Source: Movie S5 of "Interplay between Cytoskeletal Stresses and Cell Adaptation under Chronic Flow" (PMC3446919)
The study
The authors grow MDCK cells (a canine kidney epithelial line) in a microfluidic channel, perfuse medium over them for hours, and follow stress in the actin crosslinker α-actinin and the arrangement of the actin cytoskeleton, with and without blockers of mechanosensitive ion channels.

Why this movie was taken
It is a condition with a channel blocker. Cells transfected with actinin-sstFRET, a stress sensor inserted in α-actinin, are exposed to a shear stress of 0.74 dyn/cm2 in the presence of 100 µM Gd3+, which blocks mechanosensitive channels. Only the CFP (donor, Cerulean) channel is shown, in greyscale; brightness shows where the actinin sensor is, and the authors use it as a label for F-actin. It is not a stress map. Single panel, 63x oil objective, one image every 2 min for about 3 h (86 frames). An arrow at top left is said to mark the onset of flow; flow direction and scale are not given for this movie.

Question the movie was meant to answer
With mechanosensitive channels blocked, what do the actinin/actin distribution and the cell do over hours when flow is applied?

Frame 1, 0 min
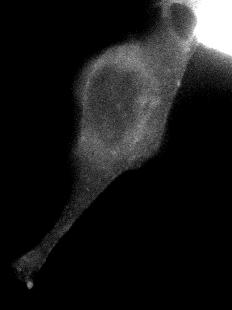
This MDCK cell carries α-actinin with a stress sensor built in, so the donor signal shows where the crosslinker sits, not how much force it bears. α-Actinin is an antiparallel dimer that ties actin filaments into cortical networks and stress fibres, which myosin II tenses against adhesions to the substrate and neighbours. In other work, shear on epithelial cells opens mechanosensitive cation channels, and the resulting Ca2+ entry can drive myosin contraction and actin remodelling. Gd3+ blocks many such channels, though not very selectively, so the experiment asks how much cytoskeletal adaptation survives when flow still pulls on the cell but that route is closed.

No flow-onset arrow is visible yet, so this is probably the resting state in Gd3+. The cell is polarised and stretched: a thick body holds the nucleus, from which the sensor is largely excluded, and a long, narrow process ends in a small spread foot, probably an adhesion site. Actinin is mostly diffuse in the cytoplasm, stronger around the nucleus where the cell is probably thicker, with only a few small puncta at the edge and process tip. No clear stress fibres stand out. At its other end the cell meets a far brighter, saturated neighbour, probably a higher expresser, whose glare hides any actinin enrichment at their contact.

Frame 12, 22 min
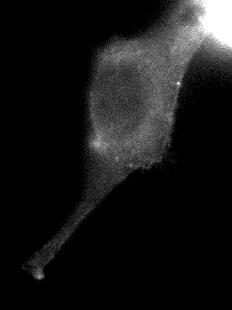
Flow starts near 12 min, when the onset arrow appears, and around that time the cell shifts its protrusive activity from one side to the other. Before flow, the shoulder toward the neighbour was active: small ruffles or blebs rose on it from 2 min and its edge advanced. After onset it stops advancing, and by 20-22 min it starts to draw back. The free margin nearer the process takes over. A tiny bump shows there at 10 min, just before onset, reappears at 14, and grows into thin, irregular ruffles at 16-18 min that are fainter by 22. Actin polymerisation probably drives this, so Gd3+ has not abolished local remodelling, but the early bump means flow need not be the trigger.

The flank beside the nucleus was drawing in fastest before onset, with the foot creeping along with it, which suggests ongoing contractility or weak adhesion. One edge punctum stays put and sharpens, consistent with an anchored actin-rich site. Actinin brightens on the nuclear border facing the ruffles at 10-16 min, and a second accumulation beside the process base builds from 18 to 22 min. Sudden, stronger shear on other MDCK cells triggers a calcium pulse and a brief perinuclear actin ring while cortical actin is lost (PMC5140269); no such reset is visible here, and no stress fibres have assembled.

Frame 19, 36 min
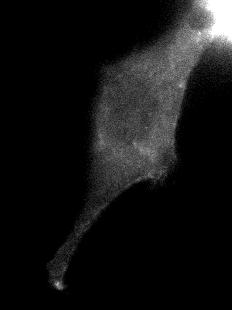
The trailing process loosens its hold and swings sideways while the cell body keeps contracting. The foot barely moves until about 28 min, then slides toward the ruffling side and narrows. The process shortens only slightly, and the edge punctum barely moves, so stage drift cannot explain this. Adhesions under the foot are probably releasing or sliding under tension or drag; flow direction is unknown. The margin between foot and ruffle becomes a concave arc, as expected of a contractile edge held between two anchorages. The opposite shoulder, which had stopped advancing, withdraws steadily through the whole interval, by about a quarter of a nuclear length.

Actin protrusion continues in Gd3+: the ruffled lobe persists, its actinin brightens at 34 min, and a small ruffle with a second actinin spot flares beside the edge punctum at 30 min. Interior actinin does not consolidate. The spot beside the process base fades after 22 min, flares at 32 and fades again, another patch lights the shoulder side of the nuclear border at 26-28 min, and a streak lies across the process base by 36. These are probably transient actin condensations, though focus may contribute. The edge punctum dims from 30 min, so that site is probably disassembling or leaving focus. No stress fibres are evident.

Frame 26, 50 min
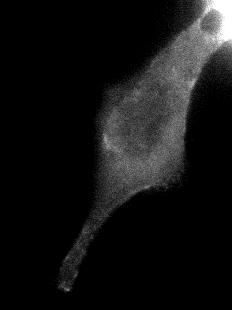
The cell draws in its opposite shoulder and becomes narrower along the axis between neighbour and foot. Body, neighbour and foot all move the same way, from drift or group movement, so the ruffling margin's apparent advance is mostly not protrusion. The shoulder changes by more than that shift: its edge withdraws, and a dim, probably thinned fringe of cytoplasm lies outside the nucleus, whose outline is more oblique. Asymmetric cortical contraction with adhesion loss would explain this. A thin spike, probably a filopodium or a retraction fibre, stands on the withdrawing neck margin at 38-42 min and is gone by 44, with a brief actinin spot nearby at 46. The process straightens while its foot narrows and dims, but the tip stays extended, so it probably keeps some attachment.

Actinin keeps relocating. The streak at the process base flares at 38 min and is gone by 40. A thin line edges the concave margin most fully at 38-42 min and is reduced to a short stretch by 50, probably a weak cable under tension. From 44 min actinin gathers along the nuclear border on the retracting side, forming a short band by 50, perhaps local cortical condensation. The edge punctum brightens slightly at 38 min and is lost by about 44, consistent with that site disassembling. No stress fibres have formed despite nearly 40 min of flow.

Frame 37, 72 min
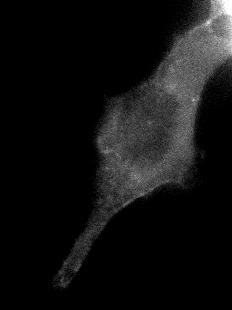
The cell is held taut between neighbour and foot, and actinin again lines its free margins. The line along the concave edge between process and ruffled lobe, weak at 50-60 min, returns as a thin, nearly continuous stripe by 62-70 min and remains in part at 72. Actin cables under such arcs elsewhere carry myosin tension between adhesions, so this is probably a cable that comes and goes despite Gd3+, though refocusing could sharpen it. A similar line outlines the neck beside the neighbour from 64 min, where the margin becomes convex, and actinin briefly edges both sides of the process at 58-66 min.

Body and neighbour shift one way while the process tip moves slightly the other, so the process straightens without clearly lengthening. Its foot loses its bright puncta but still appears attached and does not slide inward.

Interior actinin stays transient: the nuclear-border band breaks into spots by 54-58 min, fades by 60, a bright spot flares near the process base at 66, and a hooked line appears at the nuclear border by 72. Spots over the nucleus come and go, probably cortical patches. The lobe still ruffles, with faint flecks beyond its edge suggesting thin protrusions, but no stress fibres cross the body.

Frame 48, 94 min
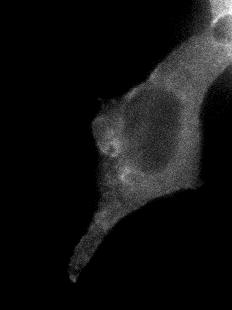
The cell now builds actin in short-lived curled patches, mostly on the side that had been retracting. At the shoulder beside the nucleus, the hooked line gives way to a bright actinin knot by 74 min, a broken ring at 80, scattered spots at 84-86, one intense spot at 88, then an arch and a small dark-centred ring by 90-94. These are probably dorsal ruffles or macropinocytic cups, though cortex rebuilding around blebs could look similar. The shoulder rounds into a lobe and its flank edges outward, so withdrawal on this side has stopped.

Other sites flare too. Spots gather at the process base from 74 min, become a pair of curls at 84 and largely disperse by 90; actinin brightens the margin just outside the nucleus at 92, and another hook lies below the nucleus at 94. The line along the concave margin is interrupted from about 76 min and is nearly gone by 82, so that cable was not stably consolidated.

The ruffled lobe sharpens into a corner with tiny spikes, probably a small anchorage. The foot narrows to an actinin-tipped point that slides inward, mainly after 84 min, while the process shortens, so its hold is probably weakening. The nucleus stands out more darkly, perhaps because the body flattens or comes into focus. Actin turnover clearly continues in Gd3+, still without stress fibres.

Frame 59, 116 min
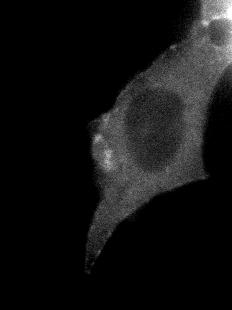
The cell redistributes its shape between anchorages while actinin keeps turning over mainly at one site. The retracting-side shoulder patch flares at 98 min into a band reaching the nuclear border, contracts to a ring by 102, dims and breaks up through 108–112, then brightens as two new clusters at 116. Such renewal in one spot fits repeated dorsal ruffling or macropinocytosis, though I see no vesicle pinching off. The other curls and a margin flare at 98 min are gone by 102.

The process tip slides slowly inward and toward the ruffling side, and the process bends into a smooth taper. Its hold is weakening but not lost. The opposite corner extends slightly beyond the nearly stationary nucleus, mostly from 104 to 108 min, and the margin above it turns concave, supporting the idea of a loaded anchorage. The neck also broadens on its retracting-side margin, so that side is no longer simply withdrawing. With Gd3+ present, shape and cortex still remodel, but no stress fibres form.

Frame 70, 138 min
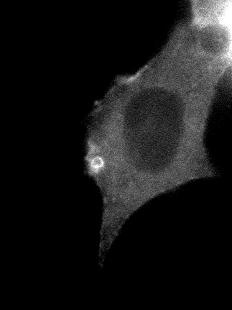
The side that was withdrawing now spreads outward, so "retracting side" no longer describes it. From 124 min, small projections and a dim fringe, probably thin cytoplasm, extend beyond the nearly stationary nucleus. Beside them an actinin spot appears on the margin, brightens by 128 min and lengthens into a short line by 138, probably local cortical bundling.

The shoulder clusters spread toward the nucleus and process base at 120 min, form a spot and a broad arc at 124, then disperse by 128. After a quiet spell with only an edge punctum, a compact, dark-centred actinin ring flares between 134 and 138 min. This strengthens the macropinocytic-cup reading, though an actin-coated vesicle or podosome-like ring remains possible and uptake is not shown.

The process keeps thinning and its tip sliding inward, while the neighbour's dark oval nears the nucleus after 130 min, so the cell shortens as it widens. The opposite corner also extends. Gd3+ still permits actin turnover and protrusion, without stress fibres.

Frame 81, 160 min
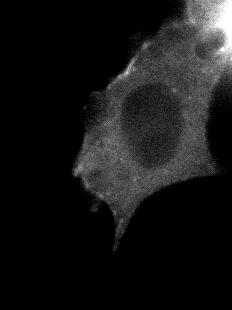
The cell spreads along the side facing away from its persistent opposite corner while its process is drawn in. The shoulder pushes out steadily through the interval into an angular corner. The neck margin beside the neighbour also moves outward from about 140 min, and from 148-152 min a dim fringe, probably thin lamella, extends beyond it. The process tip moves inward and toward the opposite corner as the process shortens, so its adhesion is probably sliding or being remodelled. The opposite corner itself creeps outward by only a little.

The actinin ring lasts to 142 min and gains a spot on its nuclear side. By 144 the ring has gone, leaving patches along the shoulder edge and that inner spot, which have largely dispersed by 148. Another patch flares at the new corner at 152-156 min and fades to a marginal trace. Faint dark rounded areas left in the shoulder could be macropinosomes or thinner cytoplasm. The line on the neck margin lasts all through, buckling into short curls at 140-144 min, straightening and lengthening by 150-152 and thickening at 154-158, so this cortical bundle outlives the flares but keeps remodelling. The neighbour's dark oval becomes two-lobed from about 150-154 min, perhaps overlapping or dividing vacuoles. Protrusion and turnover continue in Gd3+, without stress fibres.

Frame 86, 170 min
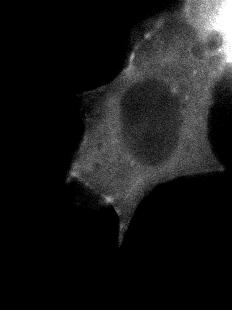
The cell pulls its outline taut between several pointed corners while its neck margin spreads outward, its largest advance of these ten minutes. The dim fringe beside the nucleus narrows into a pointed corner, and by 164-170 min a smooth concave arc joins it to the neck margin, much as contractile edges settle between adhesions. Beyond that arc, dim cytoplasm, probably thin lamella, extends past the actinin line on the neck, with more faint protrusion beyond the shoulder. The shoulder and the opposite corner also sharpen slightly outward, while the process tip creeps inward.

The marginal actinin line loses its stretch toward the new arc by 164-166 min and breaks into shorter segments nearer the neighbour, so the bundle is being dismantled where the edge is bending. A streak in the neck flares at 168 min and is gone by 170, while a new spot brightens at the process base. Two spots at the nuclear border last throughout, unlike the flares. The two lobes of the neighbour's dark oval now look like two separate rounded bodies, perhaps vacuoles moving apart.

After nearly 160 min of flow in Gd3+, the cell still remodels its edges without visible stress fibres; this movie alone cannot show whether channel block is the reason.

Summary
Α-Actinin crosslinks actin into networks that myosin II can tense between adhesions, so cell shape reflects a balance of protrusion, contraction and anchorage. At 0 min this MDCK cell was stretched between a bright neighbour and a footed process, with mostly diffuse actinin. Its neighbour-side shoulder ruffled and its flank drew in before flow began near 12 min. Ruffling then grew on the opposite margin, from a bump already present at 10 min, while the shoulder began to withdraw at about 20 min. The foot slid after about 28 min. A thin actinin line, probably a weak contractile cable, edged the concave margin at 38-42 and 62-72 min and was nearly gone by 82. From 74 min, actinin patches and rings flared and dispersed at the shoulder, most sharply at 136-142 min, probably as dorsal ruffles or macropinocytic cups. Withdrawal had stopped by about 90 min, and that side spread clearly after 124 min as the process shortened to less than half its length. By 170 min the cell was broader, with concave edges between pointed corners, probably adhesions. Actinin remained mostly diffuse, with marginal segments and spots but no visible stress fibres.

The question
The movie answers this partly. With Gd3+ present, the cell does not freeze under flow: it ruffles, draws in its process, spreads on another side and repeatedly builds and loses actinin patches. What it lacks shows against the authors' other movies. In their unblocked cells at the same shear, bright actinin flecks almost vanish within about 8 min of flow while actinin gathers around the nucleus; marginal structures then return from about 25 min and become thick, lasting bundles. Here the flecks do not dip after onset, no new perinuclear ring forms, and no thick bundle consolidates. In other MDCK cells, stronger shear triggers a calcium pulse with a brief perinuclear actin ring, and ionomycin-driven calcium entry moves actin from cortex to nuclear periphery (PMC5140269); loss of the channel Piezo1 removes interior stress fibres on stiff substrates (PMC10244755). So channel block probably removes the coordinated reset and lasting reinforcement, while local, disorganised turnover continues. This is not proof. Each movie shows one cell or pair, this cell was already active before flow and so may differ from the others, focus varies, flow direction is unstated, Gd3+ is not selective, and donor brightness does not report stress.

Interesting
First, actinin rings recur at a shoulder that later spreads into a corner (90-102, 136-142, then 152-170 min). They could be macropinocytic cups or podosome-like rings; cups seem likelier, with moderate confidence, and any link to spreading is a guess. Fluorescent dextran with a membrane marker would test uptake, and vinculin or cortactin imaging would test for podosomes.

Second, the cell exchanges one long process for several corners as its withdrawing side reverses. The shape change is clear; a shift in Rac-Rho balance or adhesion is speculative. Paxillin imaging, Rac and RhoA sensors and myosin inhibition, with and without flow and Gd3+, would test it.

Third, a dark oval persists near the neighbour, becomes two-lobed at about 150-154 min and looks like two separate bodies by 164-170 min. It could be vacuoles, an intercellular gap or an early lumen, known in MDCK cells; the separation favours vacuoles slightly, with low confidence. Confocal stacks with membrane dye and podocalyxin and ZO-1 staining would distinguish these.

